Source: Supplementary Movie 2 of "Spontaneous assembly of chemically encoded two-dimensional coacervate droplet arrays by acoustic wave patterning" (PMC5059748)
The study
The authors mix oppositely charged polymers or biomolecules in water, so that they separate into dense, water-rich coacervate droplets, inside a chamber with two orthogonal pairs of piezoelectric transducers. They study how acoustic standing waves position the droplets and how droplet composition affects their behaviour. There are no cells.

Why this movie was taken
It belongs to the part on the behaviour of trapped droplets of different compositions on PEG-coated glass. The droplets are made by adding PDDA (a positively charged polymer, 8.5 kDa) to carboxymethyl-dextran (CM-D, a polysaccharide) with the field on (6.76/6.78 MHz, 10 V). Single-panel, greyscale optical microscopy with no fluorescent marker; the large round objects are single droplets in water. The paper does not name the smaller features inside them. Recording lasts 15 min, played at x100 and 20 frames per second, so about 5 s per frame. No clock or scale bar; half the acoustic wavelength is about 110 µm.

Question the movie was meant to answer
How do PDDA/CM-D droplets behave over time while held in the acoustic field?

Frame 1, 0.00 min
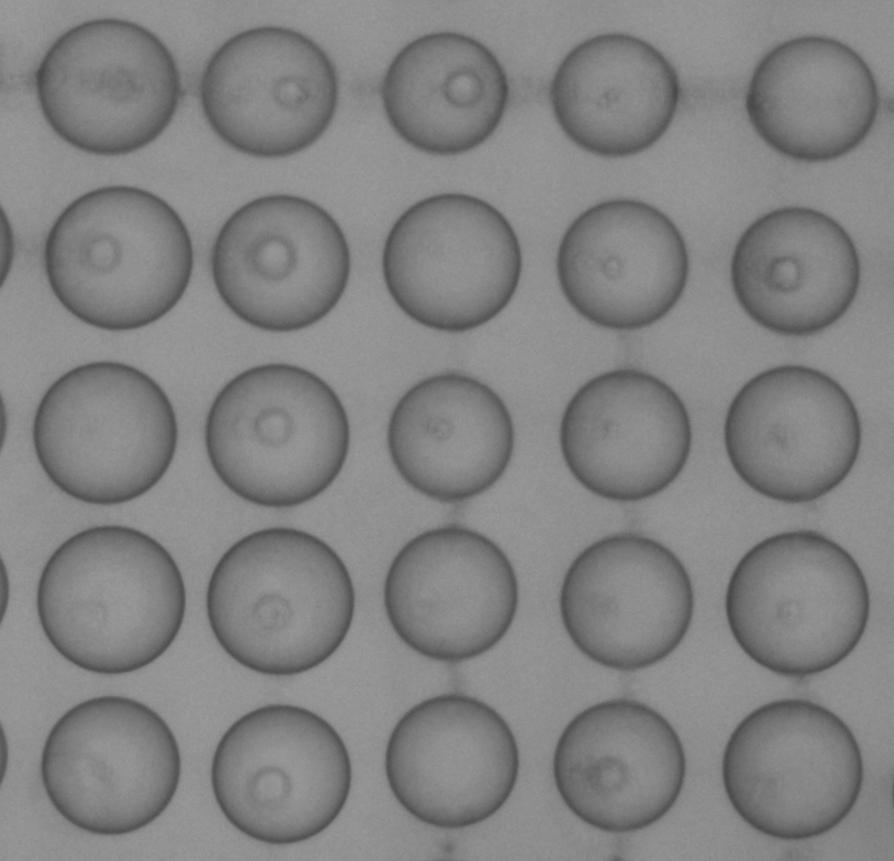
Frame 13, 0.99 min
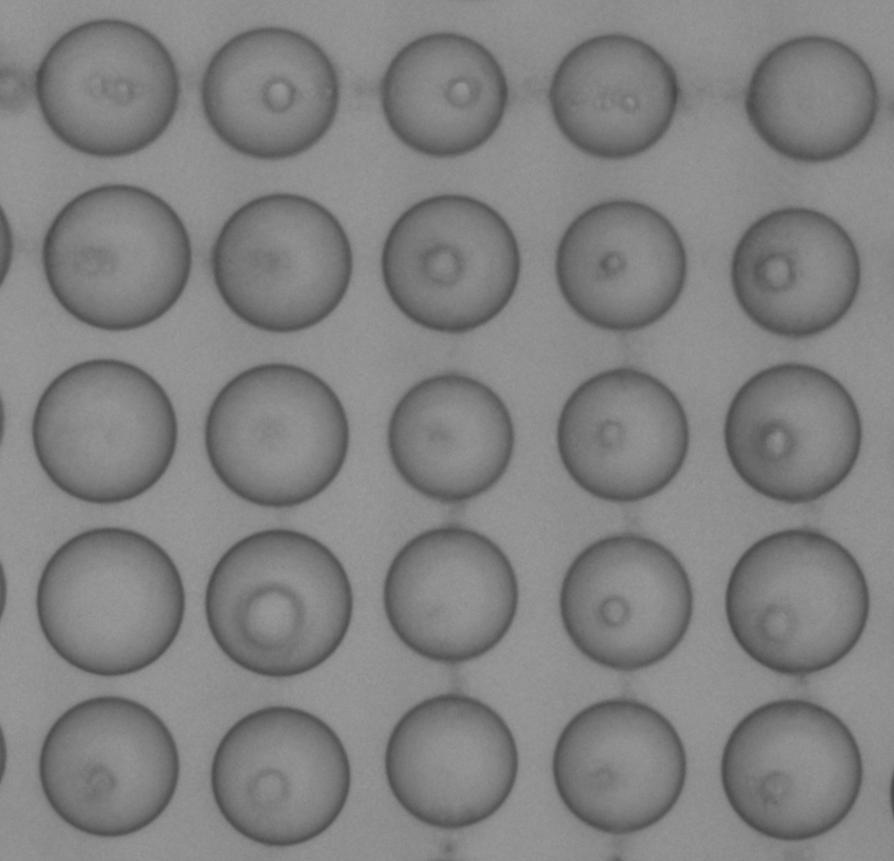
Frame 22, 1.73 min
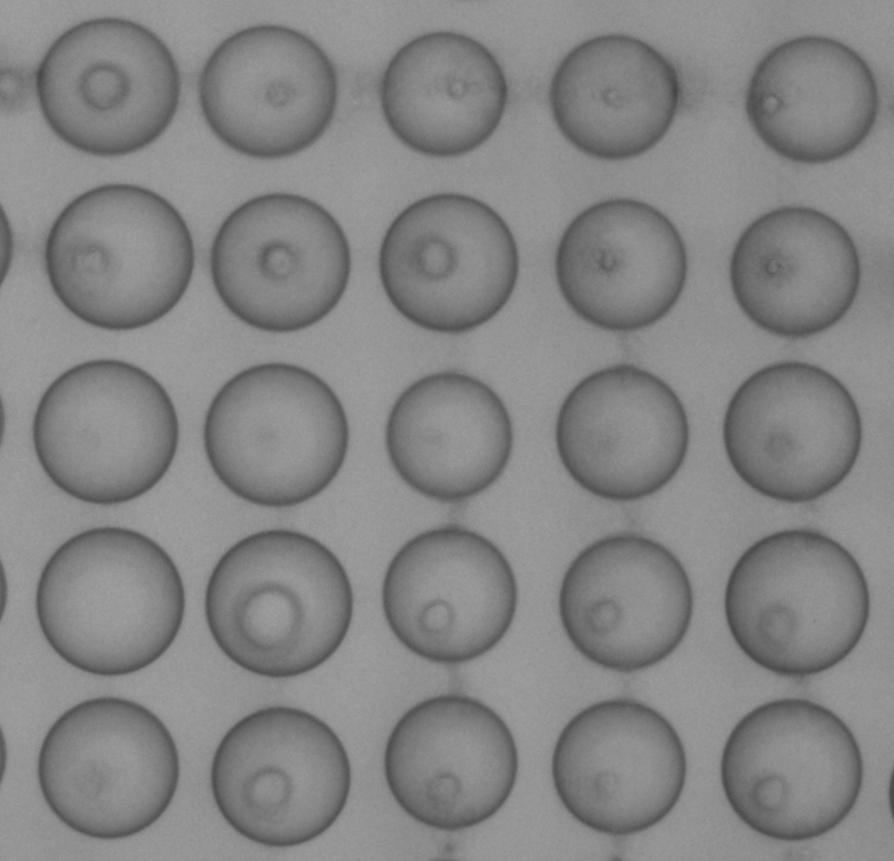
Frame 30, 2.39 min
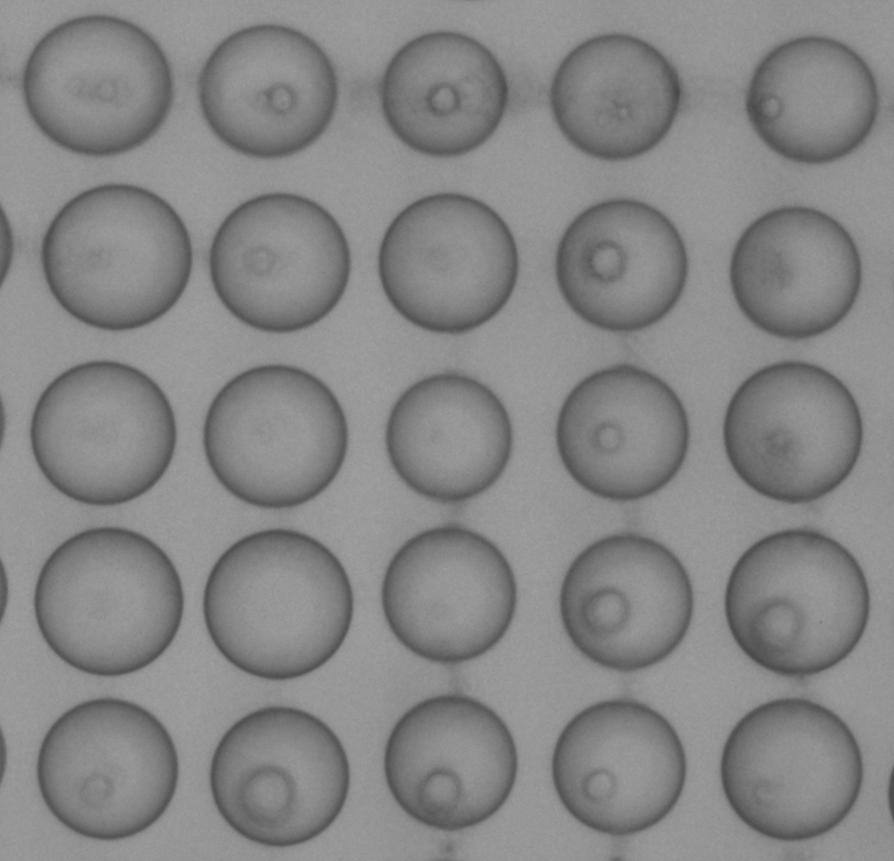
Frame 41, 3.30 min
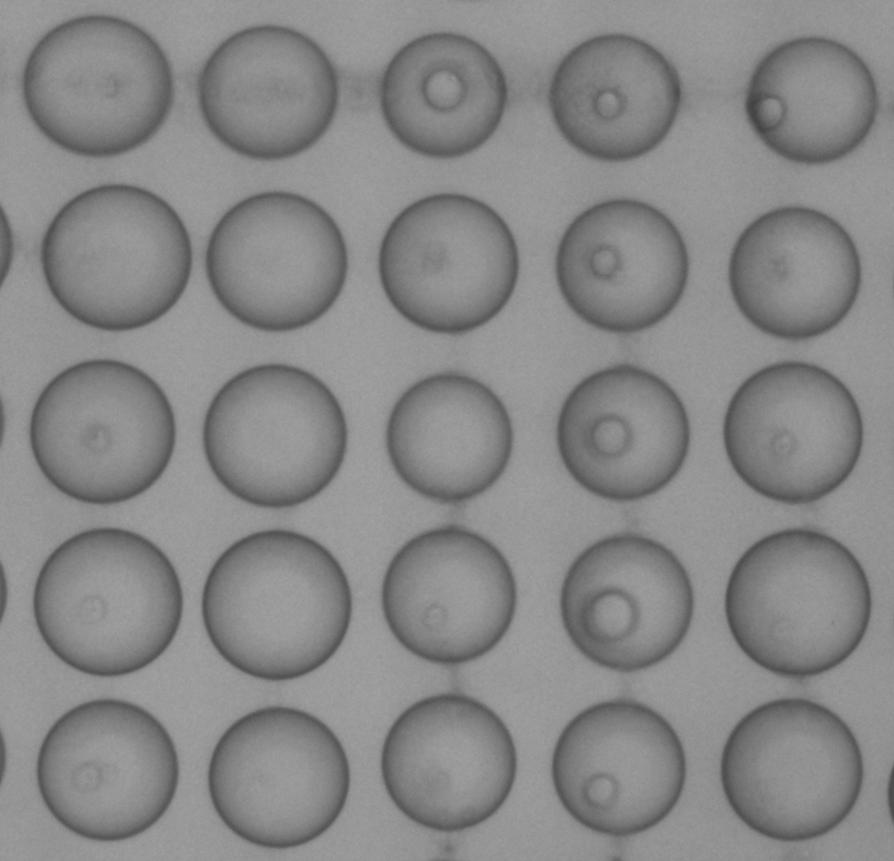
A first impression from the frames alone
Hosts widen in one step each time an inner ring vanishes, so most rings behave as coacervate satellites and not as escaping water vacuoles. Seen: across the 59 clear ring losses in the notes, the host was wider afterwards every time, typically by 0.6% against about 0.1% noise. The two largest rings gave about 3% within one frame step (8.24-8.41 and 11.62-11.70 min), and a neighbour still holding an equally large ring kept its width. Known: expelling an internal water pocket should reduce host volume. Inference: the droplets look vacuolated, but the turnover is mostly delayed fusion of late-forming coacervate with a trapped host. The background does not name these features. A width gain could also come from the host flattening when a vacuole bursts, so volume still has to be measured.

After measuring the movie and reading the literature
Rings are droplets perched on hosts before merging
In 55 of 57 cases, when a bubble-like ring vanished from a sound-trapped polymer droplet the droplet widened by roughly the ring's own volume, so these rings behave as separate small droplets lying over the host until they merge, not as water pockets escaping.

Two tests cannot be run: Movie 2 has no label to show what fills the rings and no z-stack to show where they sit. The conclusion rests on size changes in one recording, with direct viewing in a second system.

The rings look like vacuoles. If so, a host should swell as a ring grows and shrink when it vents. If rings are separate droplets lying over the host, the host should stay flat and then widen by the ring's volume.

I fitted all 25 host outlines through 183 frames; widths form rising staircases. Losses were found from inner texture alone: 57, in 22 hosts. The host widened in 55 of 57; the two others are flat within noise. Windows without a ring, or with a stable ring, centre on zero. In reverse, 45 of 47 jumps above 0.4 px followed a ring.

Event sizes fit the satellite prediction better than venting in 55 of 57. Host R^3 gain tracks ring r^3 with rank correlation 0.89 and slope 0.91. The slope is 0.87 with matched dark-line edges, and 0.49 with the blurred outer ring edge. Volume agreement is therefore approximate; its interval lies just below 1. In 25 of 25 epochs of ring growth the host was nearer flat than the vacuole prediction, though in three it widened by up to 0.09 px.

In Movie 1 a droplet of the same look protrudes beyond its host. Its radius of 28 px predicts the one-frame merger to within 13% by volume. All 8 ring losses detected there widen the host. Movies 3 and 4 show no such hosts.

Seen: the widening, its size relation and the flat growth. Inferred: same composition, position above, and slow film drainage. Detected losses account for about 48% of host gain; missed losses or continuous uptake may supply the rest. The claim covers detected rings in this field.

The source paper reports growth by coalescence and plots smooth mean diameters, and Fig. 2a shows an overlapping pair. It does not identify these rings and describes Movie 2 only as spinning. The group's vacuole paper has the opposite size change. What remains new is a single-droplet account of a known process. Whether the reported spinning is satellites wandering is open: net turning is small but not balanced, and sampling is slow.

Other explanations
Vented water vacuole (about 2%). For: looks like a bubble; the group reported vacuoles in another coacervate. Against: wrong sign in 55 of 57; no host swelling to match in 25 of 25 growth epochs.
Vacuole burst plus flattening (about 1%). For: height was not measured. Against: would have to copy ring volume across sizes with no footprint change during growth; x and y widen alike (0.37, 0.36 px).
Fit biased by the ring (about 1%). For: dark ring near dark rim. Against: three alternative measurements give 56-57 of 57; windows with a stable ring are flat.
Focus or brightness jump (<1%). For: one global jump, f176>177. Against: median host change 0.05 px there, far from the two largest events (f103, f143).
Immiscible second phase inside the host (about 1%). For: unlabelled. Against: host should swell as it grows.

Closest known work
Nearest, opened: PMC5059748 (source): same process, coalescence at nodes giving smooth mean growth. Left as new: identifying the rings in Movie 2, single-host staircases, and ring-to-host volume matching.
PMC4756681 (opened): electric-field PLL/DNA coacervates; vacuole growth goes with expansion and expulsion with contraction, the opposite of what is measured here.
PMC11053090 (opened): coacervates on passivated glass slowly coalesce after settling; no perched satellites or step measurement in the passages read.
PMC13001102, PMC9400878, PMC11788481: abstracts only; coalescence or its arrest. Volume-conserving fusion is established knowledge. Searches found no report of this staircase; openly licensed papers only.

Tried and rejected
First ring fit returned nothing. Width-first step detection misses small steps, so texture-first was used. Withdrawn: reading host shape from the slope (PDDA/ATP 1.4-1.9 against 0.9). The best case, the protruding droplet, gives 1.13 when its radius is measured on the protruding arc, not the 2 expected for a hemisphere; the automatic fit had read its radius as 19.5 px, not 28. In Movie 1, 7 automatic ring fits gave ratios with a middle half of 1.65-3.61, so ring sizes there are unreliable. Sustained one-way orbiting: not found in single hosts.

